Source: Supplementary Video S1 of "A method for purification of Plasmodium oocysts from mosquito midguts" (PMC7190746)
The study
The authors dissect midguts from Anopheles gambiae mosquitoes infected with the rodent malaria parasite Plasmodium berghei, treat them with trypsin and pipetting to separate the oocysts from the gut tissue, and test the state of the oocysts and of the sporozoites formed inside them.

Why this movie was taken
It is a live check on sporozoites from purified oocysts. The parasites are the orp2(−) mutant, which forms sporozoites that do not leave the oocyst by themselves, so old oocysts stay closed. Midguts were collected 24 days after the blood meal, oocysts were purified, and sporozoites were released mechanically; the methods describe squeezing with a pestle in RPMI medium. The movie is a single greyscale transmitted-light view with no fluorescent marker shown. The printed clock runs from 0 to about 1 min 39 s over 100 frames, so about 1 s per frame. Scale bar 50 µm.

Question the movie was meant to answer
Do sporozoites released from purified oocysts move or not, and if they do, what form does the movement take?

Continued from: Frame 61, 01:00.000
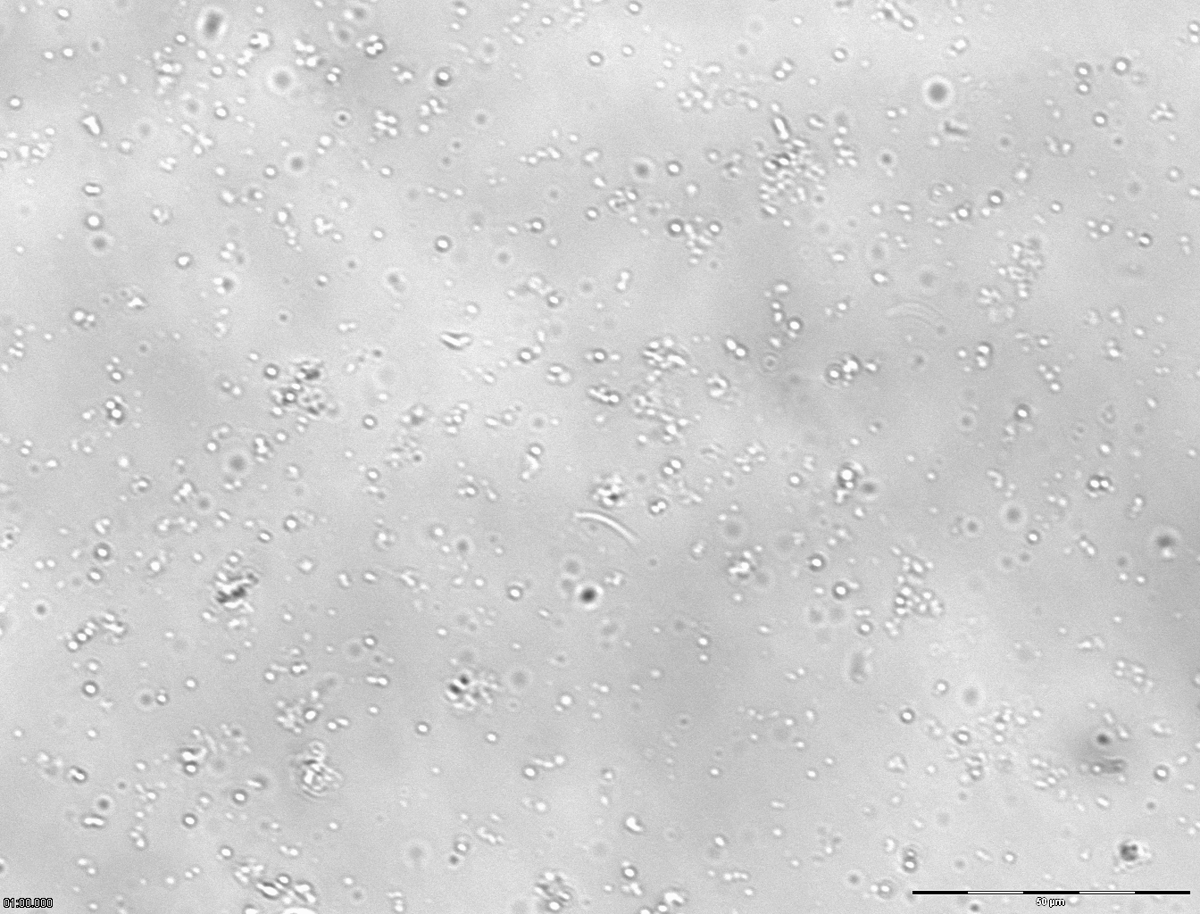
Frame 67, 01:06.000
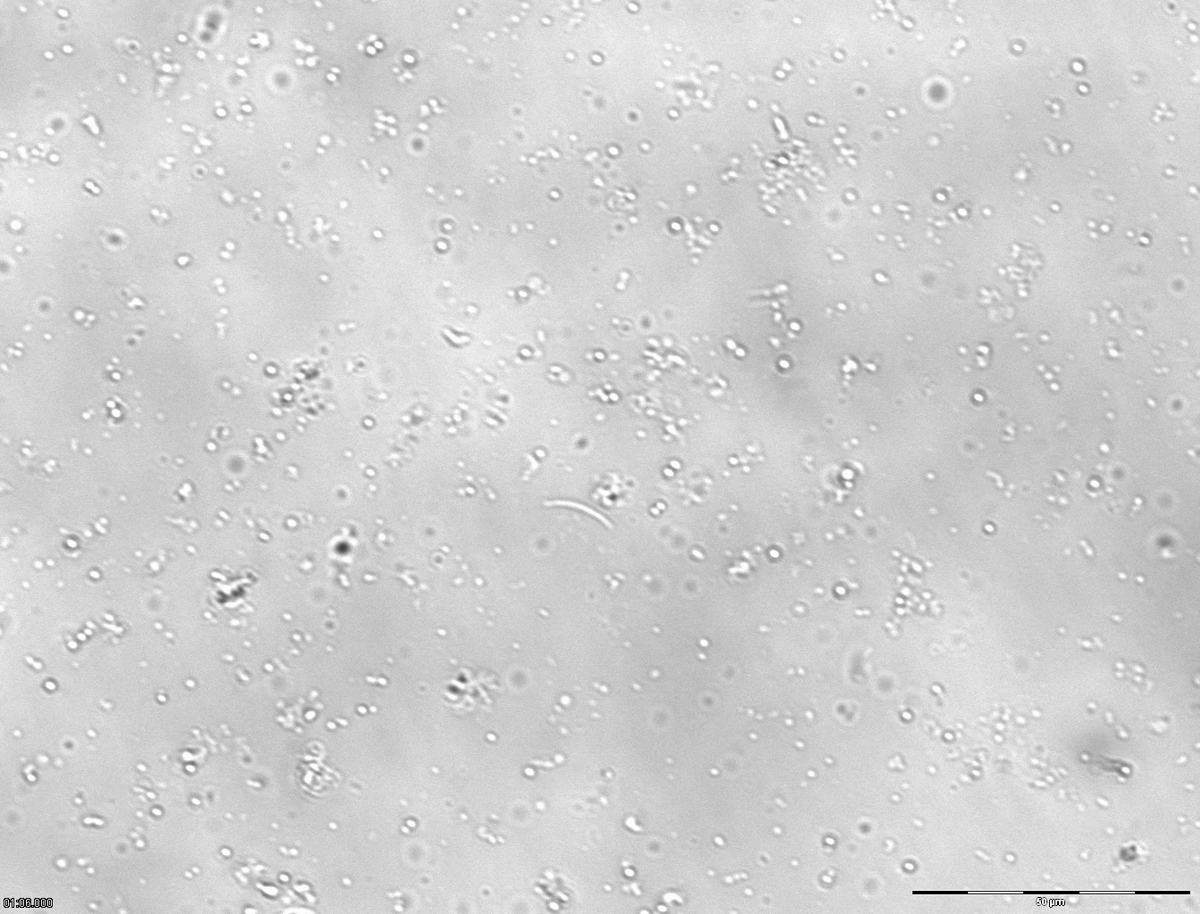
The sporozoite reverses along its own track instead of circling, which is the clearest back-and-forth stroke so far. For about two seconds it goes on turning: its front end moves around and back by roughly 5–6 µm, and the trailing end follows by nearly 4 µm. Much of this is pivoting rather than pure gliding, and the front looks fainter, so it may have lifted off the substrate. Over the next four seconds both ends retreat 8–9 µm, about 2 µm/s, the cell swings back to its earlier tilt, and it finishes about 5 µm downstream of where it began.

This resembles patch gliding, with the actin-myosin motor moving the body over one weak adhesion site. The retreat needs no motor, however: it follows the flow, and drag on a cell whose front adhesions failed could produce it. The upstream strokes remain better evidence for the motor, and productive circular gliding is not supported.

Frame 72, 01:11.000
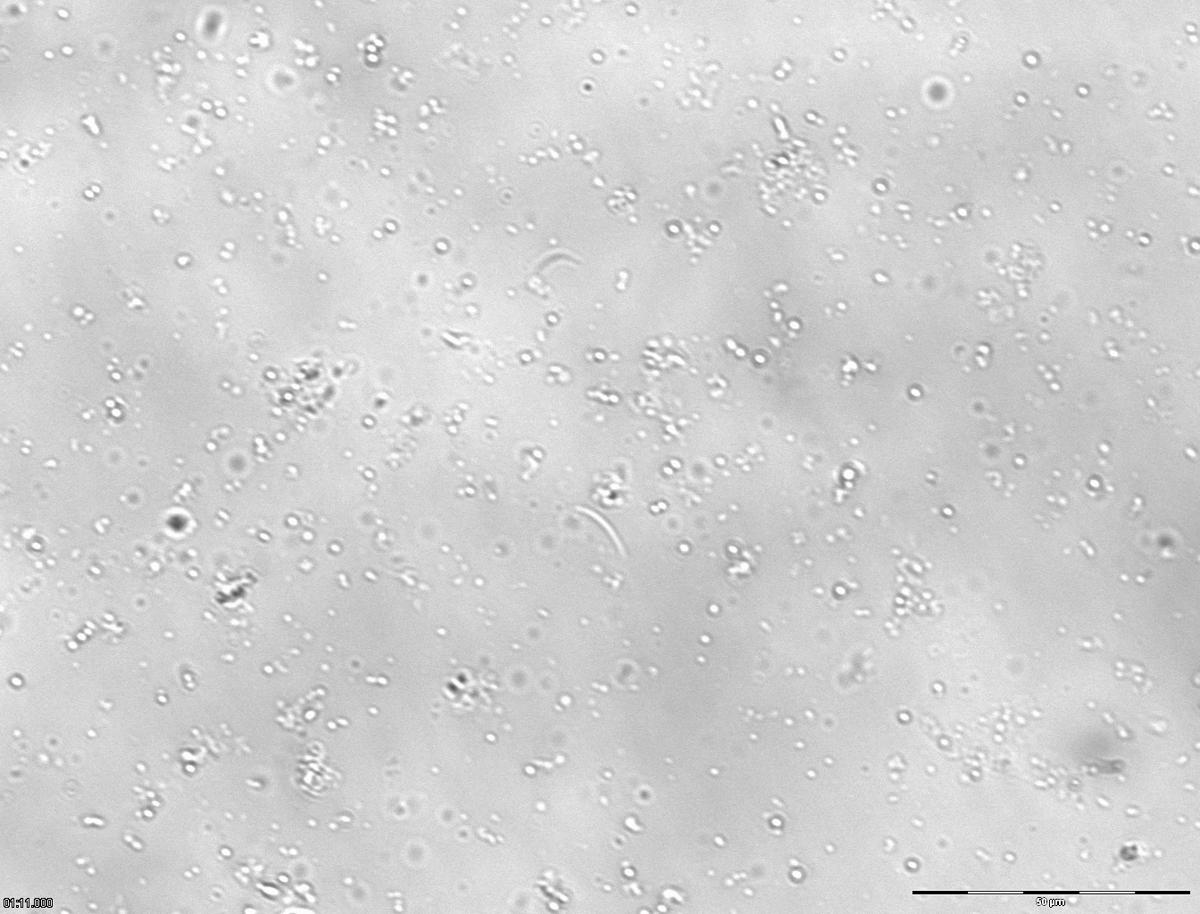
The attached sporozoite glides upstream again with the same end in front, beginning a second large cycle and strengthening the case for patch gliding. It first slips downstream another 2 µm or so, in about a second, and pauses. Over the last three seconds it advances roughly 8 µm past the clump at about 2.5 µm/s, turning some 30° along its curve as the rear follows the body's path. The same leading end in both strokes supports calling it apical, with actin-myosin again moving adhesins rearward. This argues against a chance pivot or recoil, while the intervening retreat could still be drag after the front adhesions let go.

A second curved, slender cell, now clear enough to identify as a sporozoite, makes a useful contrast. It travels about 35–40 µm downstream, at a speed similar to the dark sphere's, and its outline changes from nearly straight to strongly arched, probably because it rolls. Without a substrate grip, it is simply carried by the flow, so its drift says nothing about its motor.

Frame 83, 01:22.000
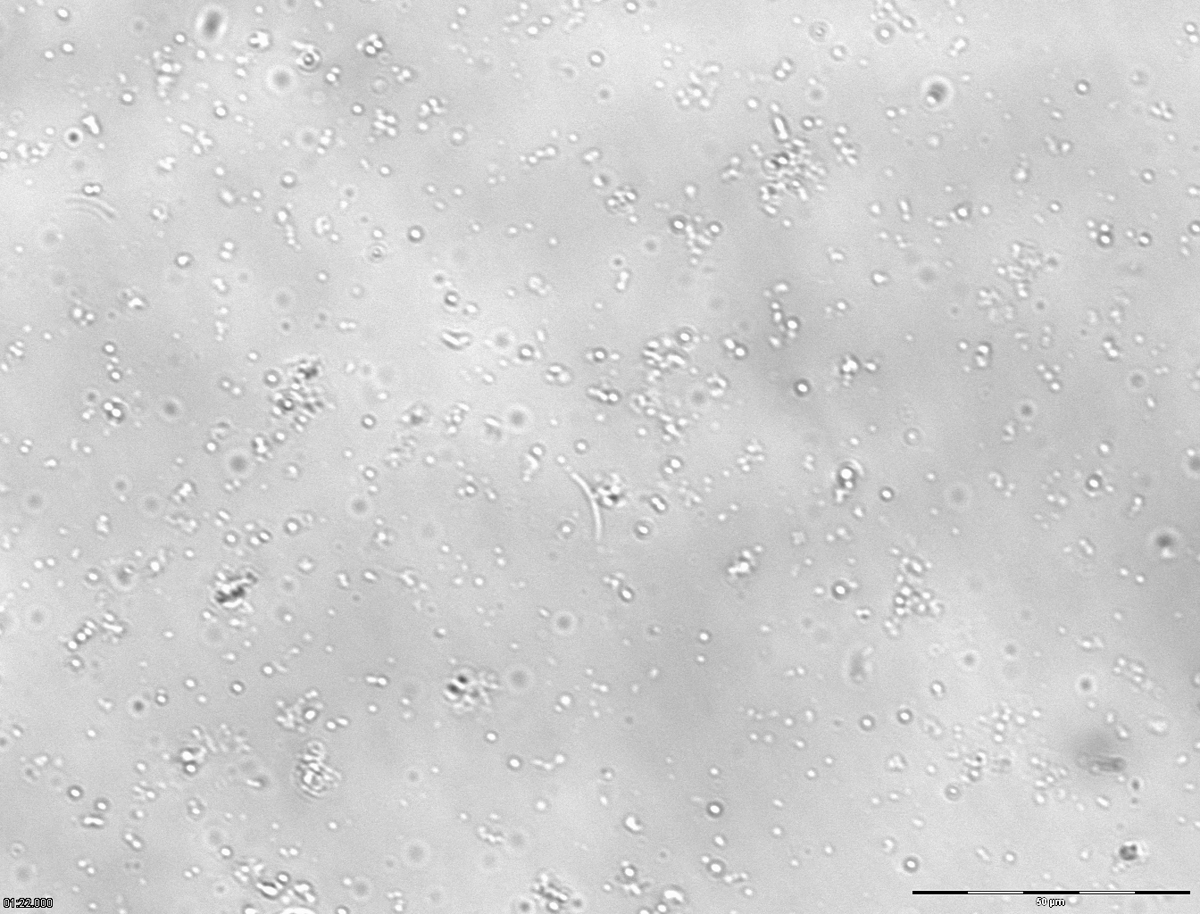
The attached sporozoite completes another forward-and-back cycle and starts a new turn, so its movement now looks repetitive, as expected for patch gliding. Over about two seconds its front end swings round by some 7 µm until the cell is nearly upright, lying across the flow. The front half looks faint and is bent sharply downstream, so it has probably lifted off while the rear half stays held. The cell then backs up over about four seconds, fastest near the end, its rear retreating about 8 µm. In the last four seconds it swings some 35–40° again, mostly within one second, but its middle moves only 1–2 µm, so this is mostly pivoting.

Both large retreats followed a steep turn with a faint front end, so the front adhesions probably fail there while another contact holds. In other work, sporozoites lacking TRAP can also shuttle over one adhesion site [PMC8557484], so actin-myosin can act without productive gliding. Drag may power the retreats and, once the front is loose, part of the turn, since the front swings downstream.

The unattached sporozoite drifts about 80 µm downstream, its outline still changing. That contrast shows the attached cell's grip persists, but this latest turn, being a pivot, adds less evidence for the motor than the earlier advances along the curve.

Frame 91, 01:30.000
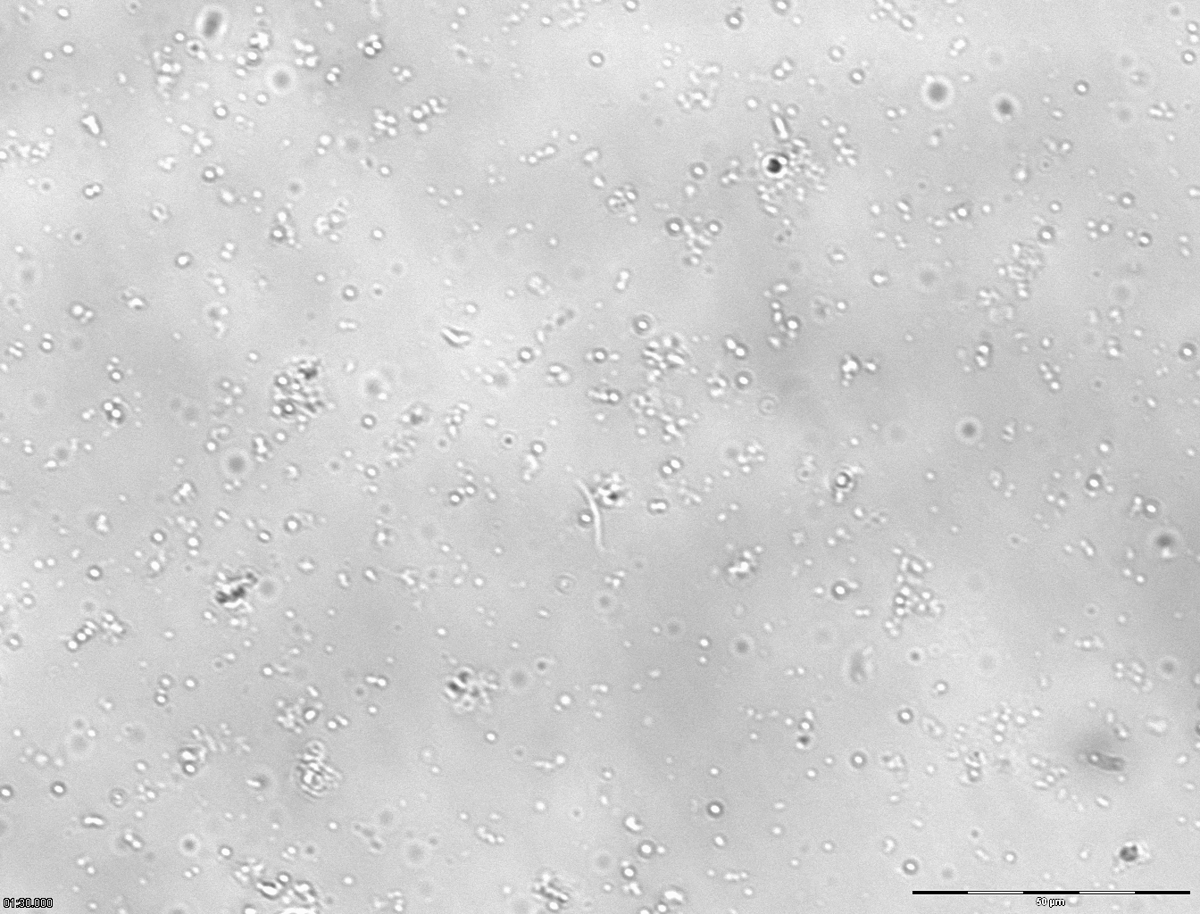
The attached sporozoite holds its turned position, glides forward once more, then begins to slip back. For about three seconds it scarcely moves. Over the next three, both ends advance about 4 µm along its own curve, front end first, at roughly 1.3 µm/s, and the cell comes almost fully upright. It pauses for a second, then slips back about 2 µm in the last one.

The advance fits an actin-myosin motor pulling on adhesions that had first held firm. Because the cell now lies across the flow, drag would not easily drive it along its length, and a swivel alone would not move both ends the same way. The hold beforehand shows that a steep angle does not make the front adhesions fail at once.

A granule drifts onto the cell from upstream at nearly 2 µm/s, crosses it, then slows sharply and stays beside mid-body for about three seconds, while an out-of-focus sphere is still carried at roughly 6 µm/s. It shifts forward and back with the cell, so it is probably stuck lightly to the surface. In other work, debris stuck to a sporozoite can reveal the rearward transport of adhesins [PMC12884444], but this granule shows no clear rearward run. The unattached sporozoite has drifted out of view.

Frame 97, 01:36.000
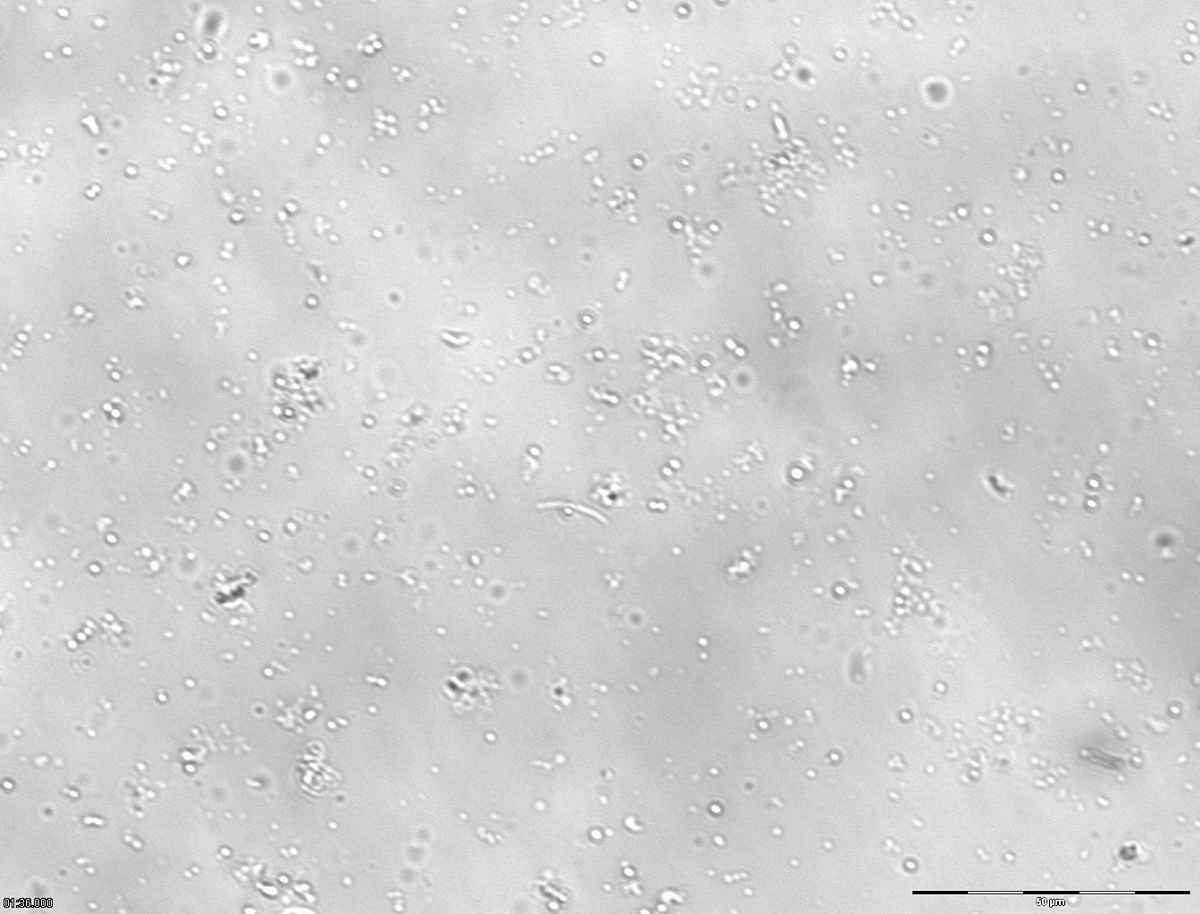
The attached sporozoite carries through the retreat it had just begun and loses its turned position, completing its third large forward-and-back cycle. It unwinds for about three seconds, fastest after the first: the rear sweeps nearly 10 µm downstream, the front rises beside the clump by about 5 µm, and the cell goes from near upright to almost level, having swung about 60°. The front moves less than the rear, so this is mainly a swivel about a surviving contact toward the front, not motor-driven travel in reverse. Flow of nearly 7 µm/s, shown by an out-of-focus sphere, could power it once other adhesions fail.

The cell then recovers about 2.5 µm upstream within two seconds, tilts briefly and partly slips back. That small upstream stroke fits actin-myosin pulling again, though elastic rebound is possible. All three retreats have begun from a steep angle, even though failure there is not immediate. A granule, probably the same one, is still near mid-body, but it has slid a few micrometres along the cell, forward during the swivel and rearward during the recovery. It is therefore held loosely, and because it barely moves over the substrate in the recovery, the cell may be pulling past it rather than transporting it.

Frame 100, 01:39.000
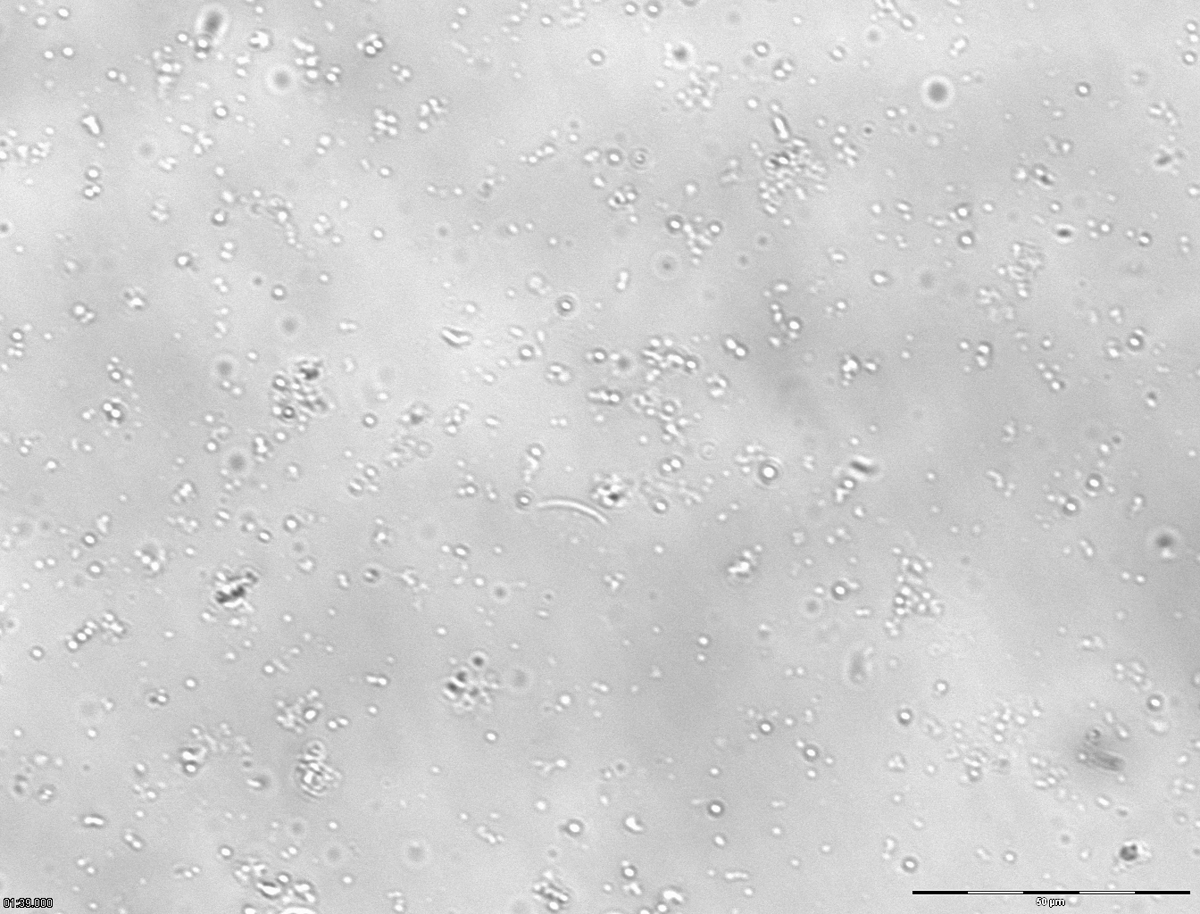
The attached sporozoite is holding again as the movie ends. Over three seconds both ends stay within about half a micrometre and its nearly level arc becomes only slightly smoother, while an out-of-focus elongated body drifts about 24 µm downstream. It therefore still grips the surface, but starts no fourth advance.

The mid-body granule moves slowly for a second, then passes the rear end at about 3 µm/s and leaves the cell. Its path matches rearward transport by motor-linked adhesins, but it follows the flow and keeps its speed beyond the cell, so washing off is likelier.

Overall, this sporozoite does move after release: it makes three advances along its own curve at about 1.3–2.5 µm/s, two into the flow and one across it, led by the same end and each followed by a retreat. That resembles patch gliding, with some swivelling on a single contact, and probably reflects a working actin-myosin motor with poorly coordinated adhesion, though drag may drive the retreats. Sustained circular gliding never appears, and one attached cell cannot represent the whole preparation.

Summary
A *Plasmodium* sporozoite moves when actin-myosin beneath its membrane pulls surface adhesins rearward against a substrate, and its curved body usually turns that pull into circles. Here one attached sporozoite, about 13–14 µm long, stayed intact after mechanical release and held its place while flow carried loose bodies past. From 0 to 10 s it flexed, rocked by about 1 µm and slipped 2 µm downstream, then lay almost still until 36 s. From 36 to 56 s it moved nearly 3 µm upstream in one short stroke, then rocked back and forth by 1–3.5 µm. At 56–60 s it advanced about 8 µm along its own curve, kept turning until its front end lifted, and had retreated by 67 s. It advanced about 8 µm again at 68–71 s, turned and retreated by 78 s, pivoted to a steep angle by 82 s, advanced about 4 µm at 85–88 s, and retreated by 93 s. It finished holding, within about 4 µm of where it began. The advances probably reflect a working motor with poorly coordinated adhesion; flow may power the retreats. A second, unattached sporozoite simply drifted.

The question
The movie answers partly. It shows clearly that a released sporozoite can move: advances at 56–60 s and 68–71 s ran at 2–2.5 µm/s into the flow with the same end leading, while the unattached sporozoite drifted downstream at 66–82 s. A slower advance at 85–88 s ran across the flow. The form is repeated forward-and-back shuttling, resembling patch gliding, mixed with swivelling on one contact that resembles the "waving" described in other work [PMC8557484]. The retreats are visible at 62–67, 74–78 and 89–93 s. Sustained circular gliding never appears, and the 0, 44 and 99 s frames show how little net progress the cell made. In earlier work, sporozoites of oocyst-rupture mutants did leave circular trails after mechanical release [PMC5172368], so this cell need not show the mutant's limit. Motor dependence is inferred, because flow was present and no inhibitor was used. One attached cell cannot give the fraction that moves.

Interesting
1. The large strokes began only after nearly a minute, although strokes of 1–3 µm came earlier. The motor or adhesin secretion may activate slowly after release, or a firm contact may have had to loosen first. Confidence is low, from one cell. Timing the first stroke in many sporozoites, with and without albumin, which promotes attachment and movement [PMC6498664], would test this.

2. All three large retreats followed a turn to a steep angle across the flow, and in the first two the front end looked faint, as if lifted. The last came after a three-second hold there and then a short advance. Front adhesions may fail while another contact holds, or flow may push harder on a cell lying across it. The pattern is fairly clear, the cause uncertain. Stopping or reversing flow, with interference reflection imaging of contacts and cytochalasin D to block actin, would separate these.

3. A granule stuck near mid-body for about nine seconds, slid along the cell, then left past the rear at about 3 µm/s. Motor-linked adhesins could have carried it, but washing off is likelier. Beads held on the surface with a laser trap, with and without cytochalasin D, would test for active rearward transport.

